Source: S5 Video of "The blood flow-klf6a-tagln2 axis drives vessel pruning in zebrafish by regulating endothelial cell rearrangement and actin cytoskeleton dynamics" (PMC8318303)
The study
The authors use live confocal imaging of transgenic zebrafish embryos to follow how the ventral capillaries of the caudal vein plexus in the tail are remodelled into the caudal vein, and test what blood flow and candidate genes do in this.

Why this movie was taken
It is the last of five quick scans (48, 51, 53.5, 56 and 58.5 hours post fertilization, hpf) used to measure red blood cell velocity in two neighbouring branches, upper and lower, of a vascular loop. This one is at 58.5 hpf in a Tg(flk1:EGFP;gata1a:dsRed) embryo; no treatment is stated. Green (flk1:EGFP) marks vessel endothelial cells; red (gata1a:dsRed) marks red blood cells. Single panel, 72 frames; printed clock 0 to 9.873 s, so about 0.14 s per frame. Scale bar 100 µm. The frames do not label the branches or the embryo's orientation.

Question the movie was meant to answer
How do red blood cells move through the neighbouring vessel branches at this stage, and how does their movement compare between branches?

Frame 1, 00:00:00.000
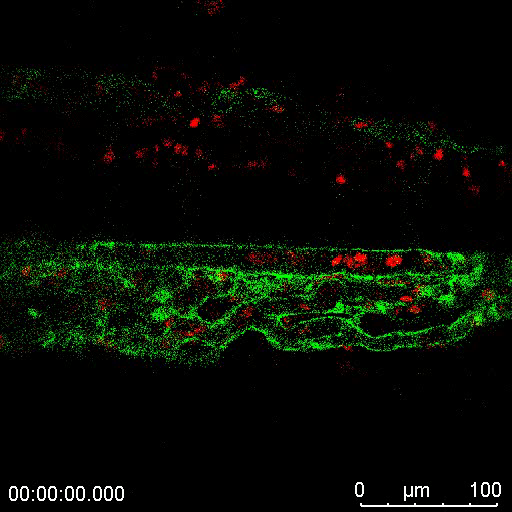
The tail circulation is built as an arterial supply with a venous return through a honeycomb of channels. Blood is normally pumped tailward along the caudal artery, turns near the tail end and drains back to the heart through the caudal vein plexus. From other work, this plexus is later pruned: ventral capillaries lose flow or merge as blood concentrates in one main caudal vein. Since flow shapes which branches endothelial cells keep (as in zebrafish brain vessels, PMC3419171), comparing red cell speed in the upper and lower arms of a loop tests whether one arm is already favoured.

At 58.5 hpf the plexus is still a network. Flk1:EGFP endothelium outlines a straight tube about 20 µm wide, probably the caudal artery, and beneath it interconnected channels enclosing dark spaces, some probably tissue islands and others lumens. Two loops are candidates for the comparison. A larger one has arms above and below a long thin island. Inside its lower arm, a short flk1:EGFP-lined slit sets off a narrow, endothelium-rich strand along the ventral edge, which could be a second, smaller loop being remodelled. Gata1a:dsRed red cells are bunched in the straight tube, while those in the plexus are sparse and scattered. Most red spots dorsal to it lie outside clear vessel outlines and may be pigment or skin autofluorescence. One frame cannot show direction or speed.

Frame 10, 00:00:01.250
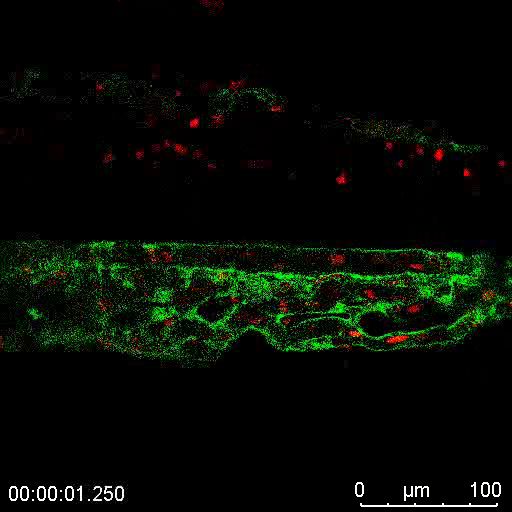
Blood is flowing through both the artery and the venous network. Gata1a:dsRed cells keep changing position in the straight tube, and its dense opening cluster is replaced by smaller, scattered groups within a fraction of a second.

Red cells pass both in the channels dorsal to the thin island, the upper arm, and in the ventral channel beneath it, the lower arm. The ventral channel held little signal at the start. In the last scan, two cells there probably move together away from the tail-end turn: each advances about 50 µm and their spacing of about 33 µm is kept. That is roughly 360 µm/s, in the direction expected of venous return. The lower arm is therefore open, but its cells keep to the dorsal side of the flk1:EGFP-lined slit. None enters the narrow strand along its ventral edge, so this ventral-most path carries no visible cells and may be closing.

The flk1:EGFP walls keep their layout, as expected, since remodelling takes hours. Most dorsal spots stay fixed while blood moves, supporting a non-circulating source. A few brief bright ones within the dorsal flk1:EGFP outline are probably red cells in the dorsal longitudinal vessel.

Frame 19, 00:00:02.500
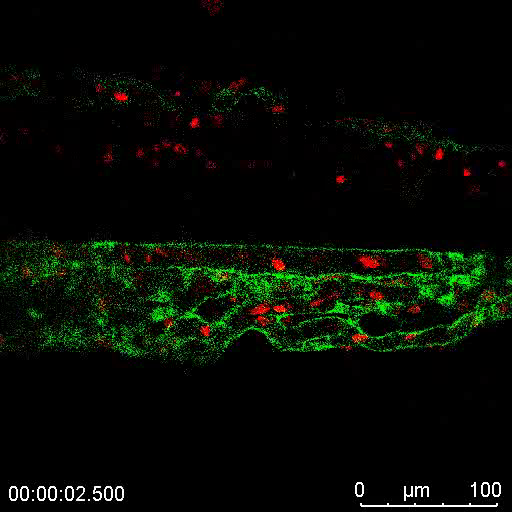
Red cells are streaming through both arms toward the head, and the best matched scan shows no clear difference in speed. Between 1.81 and 1.95 s, three gata1a:dsRed cells in the tail-end part of the lower arm are probably the trio seen beneath the thin island one scan later, each having moved about 56-65 µm in the same order (roughly 390-450 µm/s). In that same scan, a bright pair in the upper arm probably became the pair nearer its outlet, 58-71 µm further on. Matching each cell to its nearest neighbour would give only 80-200 µm/s, but cells that move more than their own spacing per scan make such matches unreliable.

The lower-arm cells still run dorsal to the flk1:EGFP-lined slit, leaving the ventral strand empty. By the end, several cells occupy the region above the ventral notch, where the arms probably converge. In the artery, dense groups alternate with sparse stretches, and some clusters seem to jump tailward by tens of micrometres per scan, near the limit for tracking.

Brief bright cells keep appearing within the dorsal flk1:EGFP outline.

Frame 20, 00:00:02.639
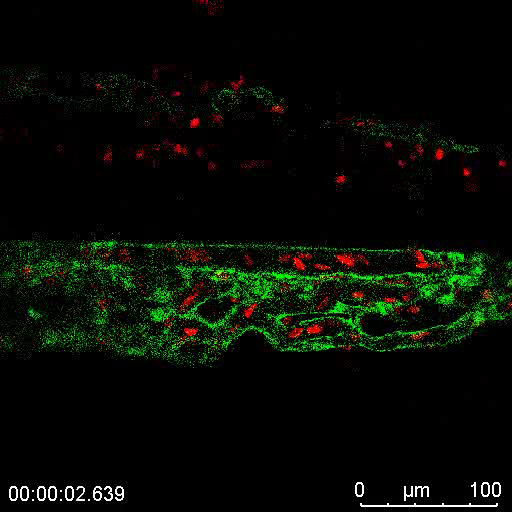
Red cells keep draining headward through the lower arm. Two bright gata1a:dsRed cells now sit within its lumen beneath the thin island. If they are the two cells that lay further tailward one scan earlier, kept in order, they covered about 35-49 µm in 0.14 s, roughly 250-350 µm/s, somewhat below the trio's speed.

In the upper arm, one nearest match moves only about 12-14 µm headward, but identities are unsafe and replacement by a following cell would look the same, so slower upper flow is not shown.

The large group at the upper arm's outlet and above the notch has left. Some of it may be the large cell now about 65 µm further on. Cells lie on both sides of the small flk1:EGFP-lined island beyond the notch, so the stream probably divides again and the network still offers parallel routes.

The artery holds more cells, possibly a heartbeat pulse, although chance spacing of cells would look similar.

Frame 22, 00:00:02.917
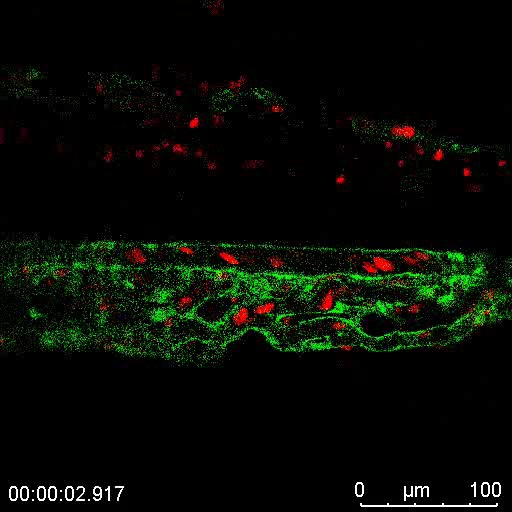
The two arms are delivering red cells into a shared channel above the ventral notch. The pair of gata1a:dsRed cells in the lower arm is probably the pair that reaches the notch one scan later, having moved about 45-50 µm headward in 0.14 s (roughly 340 µm/s, in line with the earlier ordered matches). A second pair lies near the upper arm's outlet at that moment. If these are the two large cells now around the notch, they advanced only 11-16 µm (about 80-120 µm/s). Yet a cell about 70 µm further back in the upper arm could equally have arrived there, so this does not show slower upper flow.

The lower arm now holds fewer bright cells, probably a gap between arrivals rather than lost flow.

A bright cell or doublet newly appears within the dorsal flk1:EGFP outline, supporting flow in the dorsal vessel.

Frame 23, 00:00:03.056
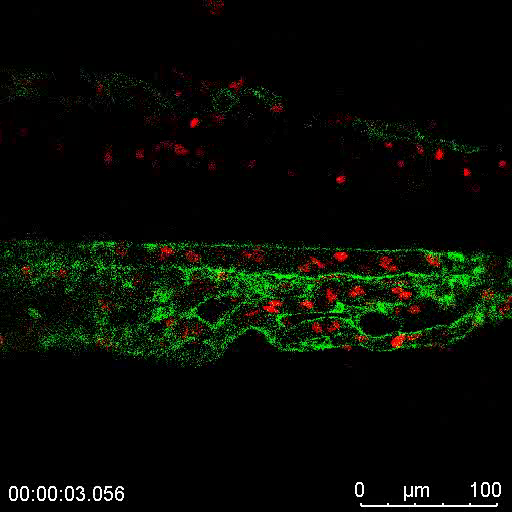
Both arms of the loop are filling with red cells at once, so neither is taking all the returning blood. Gata1a:dsRed cells are now strung through the upper arm from its tail-end part to its outlet, where previously there were few bright ones. The lower arm also gains a bright cell near its tail-end part and a pair further headward, confirming that its emptier state was a gap. The artery is well filled too, perhaps because a heartbeat is pushing cells through, though clustering by chance would look similar.

The two large cells around the notch have moved on and smaller ones have replaced them; the pair may now be the dimmer cells on the head side of the notch. If so, in order, they advanced about 44 and 59 µm (roughly 320-420 µm/s).

The nearest headward matches within each arm give only about 15 µm per scan, but cells also lie close to both starting positions, and steps of about 50-65 µm fit as well. Nothing in this scan separates the arms.

The dorsal doublet has gone, as a circulating cell would.

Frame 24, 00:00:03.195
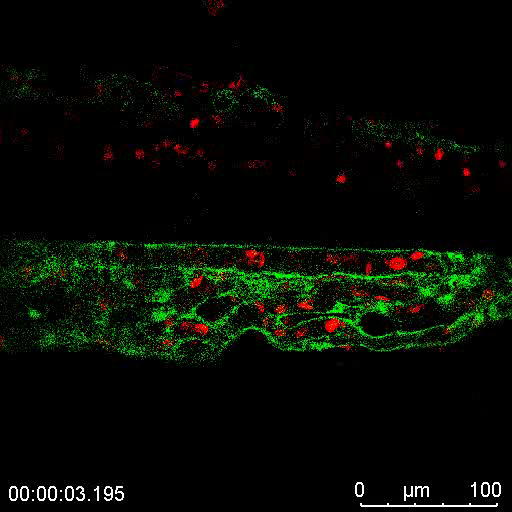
Red cells keep streaming headward through both arms, and the cells that entered together are moving on. In the lower arm, the bright gata1a:dsRed cell near the tail-end part, with a smaller companion behind it, is probably the bright cell now midway along. It and the three cells ahead of it keep their order and all advance about 41-52 µm (roughly 300-375 µm/s), one of the safest matches so far. The tail-end part has largely emptied behind them.

In the upper arm, nearest matching gives about 20 µm per scan (roughly 150 µm/s), a second gives 33-40 µm (240-290 µm/s), and a third, also keeping order, gives about 64-73 µm (460-530 µm/s). The upper arm's speed is therefore open and cannot be called lower or higher.

Above the notch, the large cells have cleared, while bright cells now lie on both sides of the small flk1:EGFP-lined island, supporting a split into parallel routes. Arterial cells probably jumped 40-60 µm tailward, opposite to the plexus, completing the out-and-back circuit.

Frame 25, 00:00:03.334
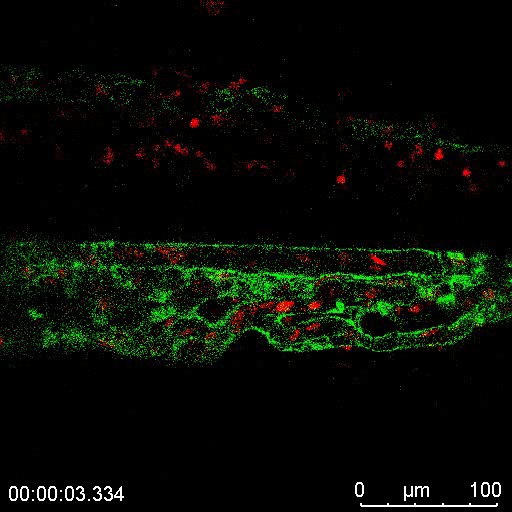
Red cells keep draining headward through both arms, and whether they have slowed is unclear. The bright gata1a:dsRed cell midway along the lower arm may be one of two elongated cells ahead, only about 14 or 28 µm further on (roughly 100 or 200 µm/s). The cells that were ahead of it, however, could be those now trailing through the shared channel above the notch, about 47-59 µm further on, as in the scan before. A new cell has entered the lower arm's tail-end part, so supply continues.

In the upper arm, nearest matches give about 10-19 µm per scan, but a step of about 77 µm (550 µm/s) keeps the spacing of four cells running from the arm into the shared channel. The same trailing cells fit either arm, so neither speed is secure.

The artery has lost most of its bright cells, so the supply of red cells varies from moment to moment.

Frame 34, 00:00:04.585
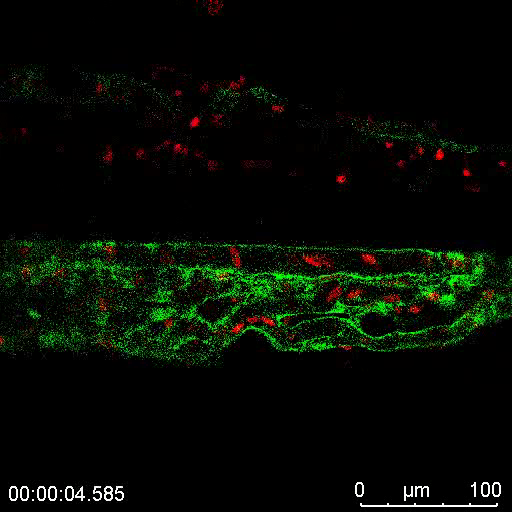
Red cells keep entering the venous loop in runs. The artery refills with gata1a:dsRed cells around 3.8-3.9 s, and by 4.45 s three bright cells lie along the lower arm, perhaps part of that supply after rounding the tail-end turn. One scan later the lower arm is almost empty and three cells curve over the notch. If the leading cell is the rearmost of these, it moved about 53-59 µm (roughly 380-420 µm/s). The two cells behind it should then still be in the arm, so they probably left the focal plane.

Meanwhile, an upper-arm cell advanced only about 15 µm (110 µm/s), or was replaced by a cell coming from further back, so the arms' speeds cannot be compared from this scan.

A few spots in and around the plexus have not moved in 1.25 s. One lies in the dark space just ventral to the upper arm and another in the thin island between the arms, both outside the channels the moving cells use. These are therefore probably cells in the tissue or autofluorescence rather than red cells stuck in the stream.

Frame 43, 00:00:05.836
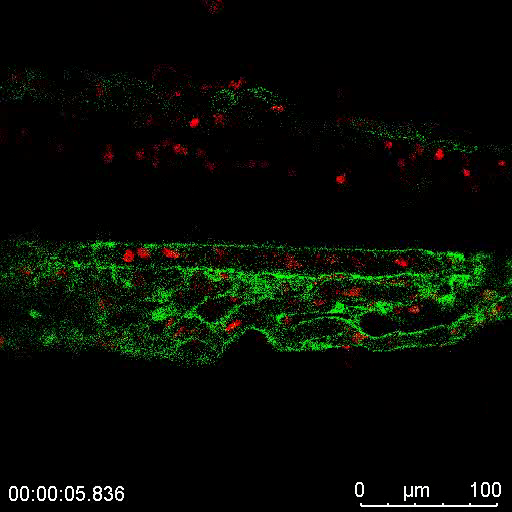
More red cells pass through both arms and then thin out, while others arrive along the artery. Gata1a:dsRed cells fill both arms by about 5.0-5.3 s, so neither captures the whole stream, and both are sparse again by 5.84 s.

In the lower arm, the speed may vary within the heartbeat. The cell near the head-side outlet moves only about 14 µm at 5.28-5.42 s if matched to its nearest neighbour, or about 37 µm if it is the cell already at the notch. One scan later, it and three cells behind it appear to advance 40-55 µm in order (roughly 290-400 µm/s), while the tail-end part empties. Arterial cells jump about 50-56 µm tailward in the same scan, so artery and lower arm move at similar speeds. Because the slow match is unsafe, this does not establish a pulse. The upper arm's group thins too quickly to match safely.

The rise and fall in cell number is also what randomly spaced cells would give, so it need not mark heartbeats or separate batches. The fixed spot beneath the upper arm still has not moved.

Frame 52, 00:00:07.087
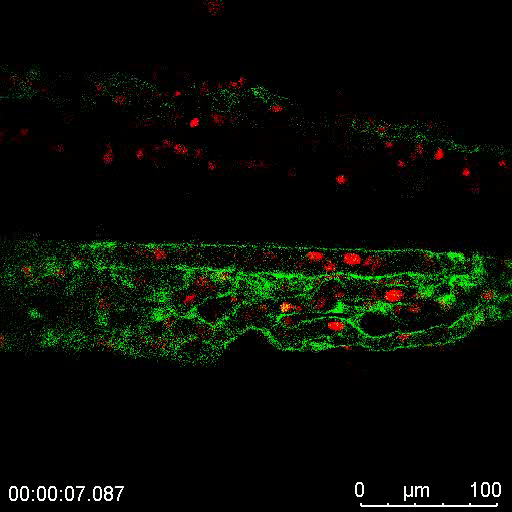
Red cells continue to load both arms, and their speeds cannot be told apart in this stretch. By 6.12 s about five gata1a:dsRed cells line the upper arm while a bright one sits in the lower. One scan later the upper group has mostly cleared and a bright cell lies at the junction above the notch. Keeping cells in order, upper cells advanced perhaps 18-34 µm, and the lower cell either about 30 µm or, if it is the junction cell, about 69 µm. In the last scan, lower cells probably advanced 35-40 µm (250-290 µm/s), while the large upper cell moved either about 26 or about 49 µm (190 or 350 µm/s). Changing brightness makes all of these identities uncertain.

Arterial cells probably moved 26-28 µm tailward in that last scan, so inflow continues, although longer steps would be missed by such nearest matches.

In the dorsal vessel, one isolated bright cell shifts about 26 µm headward between 6.26 and 6.39 s (190 µm/s), the clearest evidence yet that it carries flow. The fixed spot beneath the upper arm has still not moved.

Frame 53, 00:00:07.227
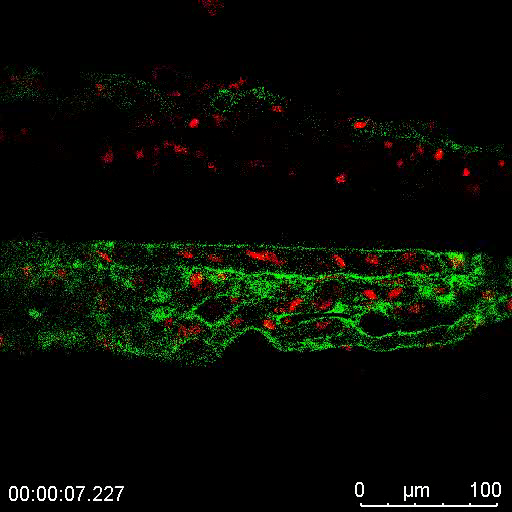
A new group of red cells is entering the artery while both loop arms keep draining headward. Gata1a:dsRed cells now string along most of the visible artery, where one scan earlier there were only a few bright ones. Tailward shifts of about 40 or 70 µm fit almost equally well, so arterial speed is uncertain at this scan rate.

In the lower arm, the bright mid-channel cell and a dimmer one behind it have probably moved in order to the junction at the notch and to mid-channel, about 50-62 µm further on (350-450 µm/s). The cell now at the junction could instead have come from the upper arm's outlet, only about 17 µm away, but the second cell favours the ordered match. Further back in the upper arm, nearest matches give 17-20 µm (120-145 µm/s), while the bright cell at its tail-end part could also have moved about 75 µm. Upper speed therefore remains open.

Headward of the notch, cells occupy channels on both sides of the small island, again supporting parallel drainage. A bright cell also appears in the dorsal vessel.

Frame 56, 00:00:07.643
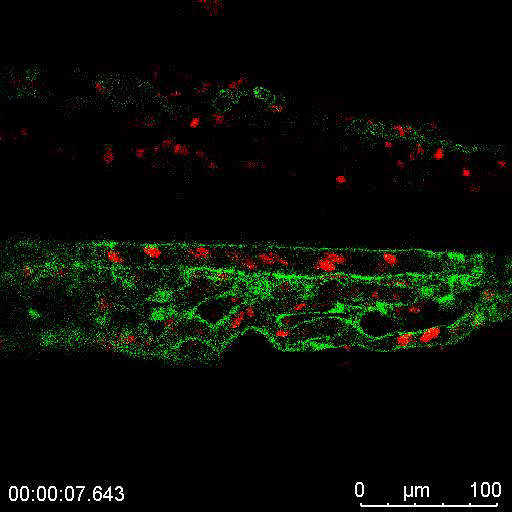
Red cells clear from the upper arm while a new group enters the lower one, so cell number in the two arms differs from moment to moment, as sparse, independently arriving cells would produce. The upper arm starts with about five bright gata1a:dsRed cells and ends with mostly small or faint ones. Over the last two scans, one bright cell and then two more appear in the lower arm's tail-end part. All lower-arm cells still pass dorsal to the flk1:EGFP-lined slit.

If the first is the cell now near the head-side outlet, it advanced about 72 µm in 0.14 s (roughly 520 µm/s). In the same scan, a cell at the upper arm's outlet probably moved 13-25 µm (90-180 µm/s). Loss from the focal plane or replacement by another cell could mimic either step, so this one scan cannot rank the arms.

Dorsal to the small island, a large cell stays within about 10 µm for three scans, then disappears, suggesting brief slowing there or successive replacements. The artery continues to supply cells, with tailward shifts near 35 µm (250 µm/s) fitting the last scan.

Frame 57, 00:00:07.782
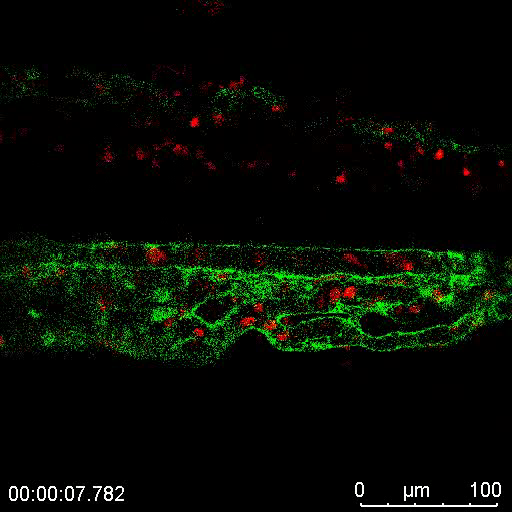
Red cells from both arms are converging on the notch, and the lower arm has drained or lost its cells from view. The two bright gata1a:dsRed cells at its tail-end part vanish in one scan, while four cells curve along the channel above the notch. If the rear two are that pair, they covered about 100 µm (over 700 µm/s), yet the outlet cell ahead would have moved only 25-60 µm. Such unequal speeds in one channel make an exit from the focal plane at least as likely, so this scan does not separate the speeds of the two arms.

In the upper arm, a bright pair appears mid-channel, perhaps two dim cells brought into focus 30-35 µm further headward (210-250 µm/s), or cells that entered from beyond the visible tail-end part. A cell nearer the outlet could have moved 25-30 µm. Beyond the notch, a cell probably advanced about 30 µm past the ventral side of the small island.

The artery has thinned, with 30-33 µm tailward shifts fitting its upstream cells, so inflow continues.

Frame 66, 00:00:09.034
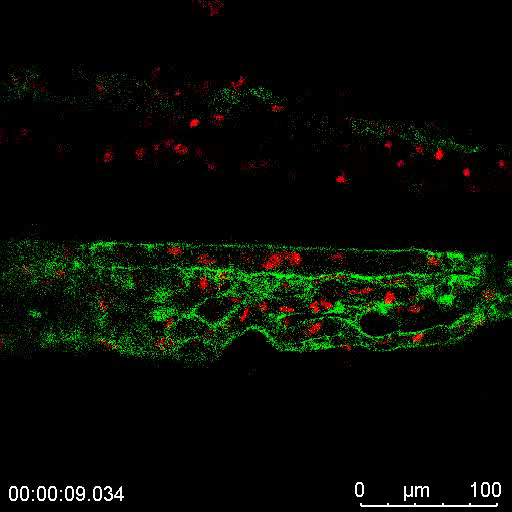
Red cells refill the lower arm within about 0.3 s of its emptying, so that lull was again a gap in a working channel. By 8.07 s, gata1a:dsRed cells lie at the tail-end turn and in the lower arm. A neighbouring pair seen there at 8.20 s is probably the pair at its outlet one scan later, having moved about 40 µm headward with its spacing kept (about 290 µm/s), one of the safer matches so far. In that scan, a bright upper-arm cell advanced either about 18 or 66 µm, depending on identity; the longer step joins two cells of similar size.

In the last scan, three upper-arm cells kept in order each moved about 20 µm (145 µm/s), but steps of about 70 µm fit too, while lower-arm matches range from 18 to 48 µm. The ranges overlap, so neither arm is shown to be faster.

A bright cell now lies dorsal to the small island while others pass ventrally, so drainage remains parallel. Arterial shifts near 50 µm tailward fit continuing inflow.

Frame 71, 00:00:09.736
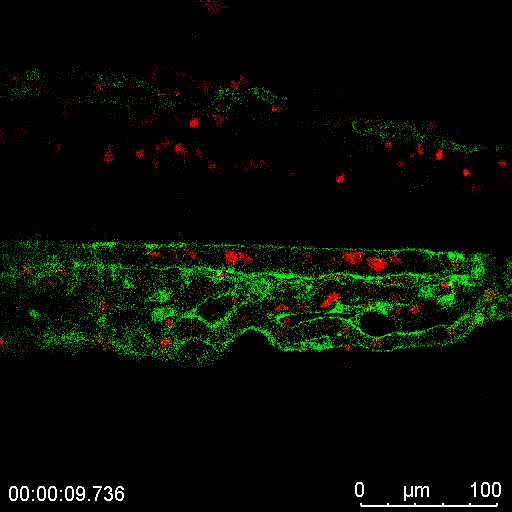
Red cells keep returning through both arms, with steps in each that are long and hard to track. At 9.45 s, one gata1a:dsRed cell lies midway along the lower arm and another near its tail-end part. One scan later, a bright cell sits slightly tailward of the first, so it must be a newcomer. If it is the tail-end cell, it covered about 76 µm (510 µm/s), but a cell rising into focus would look the same. The first cell may be the one now at the notch, about 55 µm further on. In that scan, an upper-arm cell probably moved about 25 µm (170 µm/s), or 55 µm by another match. Next, two upper-arm cells advance in order either 23-30 µm (170-220 µm/s) or 50-62 µm (370-460 µm/s), while the lower arm empties, faster than it can be tracked or by loss from focus.

The artery thins around 9.45-9.60 s and then refills, so the supply remains uneven. The dorsal vessel shows brief flashes at one site, probably successive cells crossing the plane. Both arms are still perfused, so neither has been excluded from the circuit; only the strand along the ventral edge still carries no cells.

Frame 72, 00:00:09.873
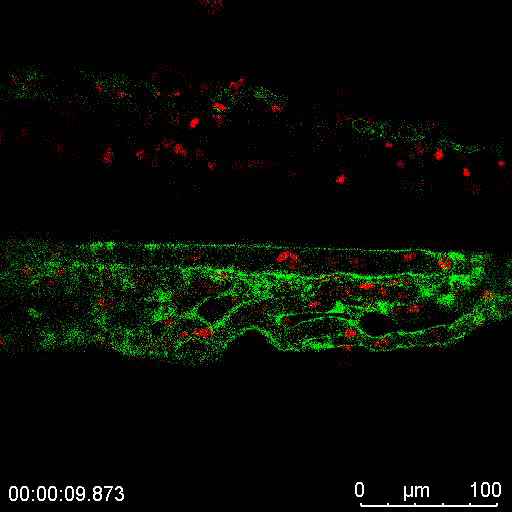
Both arms still carry red cells as the movie ends, and the lower arm refills straight after its last lull. A bright gata1a:dsRed cell appears midway along it, with dimmer ones nearer its tail-end part. If two faint cells have moved up in order, they covered about 20 and 50 µm (150 and 365 µm/s), but cells entering focus would look alike. In the upper arm, the large cell may have advanced only about 12 µm (85 µm/s), though it looks smaller and may have been replaced. A large cell beyond the notch could have come from either arm.

In the artery, three bright cells or clusters keep their order while moving about 40-50 µm tailward (290-365 µm/s).

Over the whole movie, one step recurs more often than chance in each channel: about 53 µm per scan headward in the lower arm (roughly 380 µm/s), a similar step tailward in the artery, and, less securely, about 70 µm headward in the upper arm (roughly 500 µm/s). The slow nearest matches are thus mostly mistaken identities, and the upper arm is not the slower one. Flk1:EGFP walls do not change in these 10 seconds, but no cell enters the strand along the ventral edge, which looks like a branch already out of use.

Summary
The caudal artery sends red cells tailward, and the venous plexus returns them headward through parallel channels. Both arms around the long thin island carried gata1a:dsRed cells and emptied into a shared channel above the ventral notch, beyond which the stream probably divided again around a small island. At 2.92 s cells lay in both arms and above the notch. By 4.59 s the lower arm was nearly empty while cells curved over the notch. Both arms filled at 5.0-5.3 s and were sparse by 5.84 s. At 7.64 s two bright cells occupied the lower arm's tail-end part while the upper held mostly faint ones; the lower emptied one scan later and refilled by about 8.1 s. Both were perfused at 9.87 s. These swings in cell number are no larger than random arrivals would give, so they need no batches or heartbeat pulses. Within the lower arm, all cells ran dorsal to a short flk1:EGFP-lined slit; none entered the narrow strand along the ventral edge in any frame. The flk1:EGFP walls kept their layout, as expected over 10 s of a remodelling process that takes hours.

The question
Partly answered, because the frames do not label the branches. If they are the arms around the thin island, both are perfused at 58.5 hpf and the upper is not slower. The step that recurs above chance is about 53 µm per scan in the lower arm (roughly 380 µm/s; resampling range 44-59 µm) and about 70 µm in the upper (roughly 500 µm/s; 65-81 µm). The upper value is less secure, and strong pulsation within a heartbeat could inflate it. Ordered matches agree: a lower trio moved 56-65 µm and an upper pair 58-71 µm in the same scan (1.81-1.95 s), and four lower cells moved 41-52 µm (3.06-3.20 s). Slower figures from nearest matches mostly reflect mistaken identities.

If the branches are instead those above and below the slit inside the lower arm, the comparison is stark. Moving cells crossed the upper one in 44 of 72 frames and the ventral one in none. Scans labelled 48, 51, 53.5 and 56 hpf, which appear to show the same tail, had moving cells ventral to this slit in 34, 12, 1 and 0 of 72 frames, while the side dorsal to it stayed busy. The ventral branch therefore seems to have lost red cell flow by about 53.5 hpf. Plasma flow and branches outside the focal plane were not seen.

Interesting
1. The strand ventral to the slit is rich in flk1:EGFP and free of moving cells, which suggests a branch that lost its traffic before its endothelium disappeared. The loss of red cells is well supported; whether the lumen has closed is not, because a narrow lumen could still pass plasma. A plasma tracer with z-stacks, then nuclear-labelled endothelium followed for hours, would show whether the lumen closes and its cells move into the upper branch.

2. Several dsRed spots in and around the plexus stayed in place throughout. Those near the upper arm lie in the dark tissue space beneath it and in the thin island, outside the stream. They could be erythroid cells of the caudal haematopoietic tissue, macrophages that have taken up red cells, or autofluorescence. Their persistence is clear, but their identity is not. Spectral imaging, dsRed-negative siblings and a macrophage reporter would separate these.

3. The upper arm may carry cells faster than the lower arm even though the lower one runs along the ventral edge where the main vein is forming. If real, the larger loop may be sharing return flow rather than losing an arm. Confidence is low at this scan rate, because cells move several cell lengths per scan and heartbeats (about 0.4 s; 162 beats per minute in wild-type 2-day embryos, PMC10721208) are poorly sampled. Imaging above 100 frames per second with the heartbeat recorded would test it.

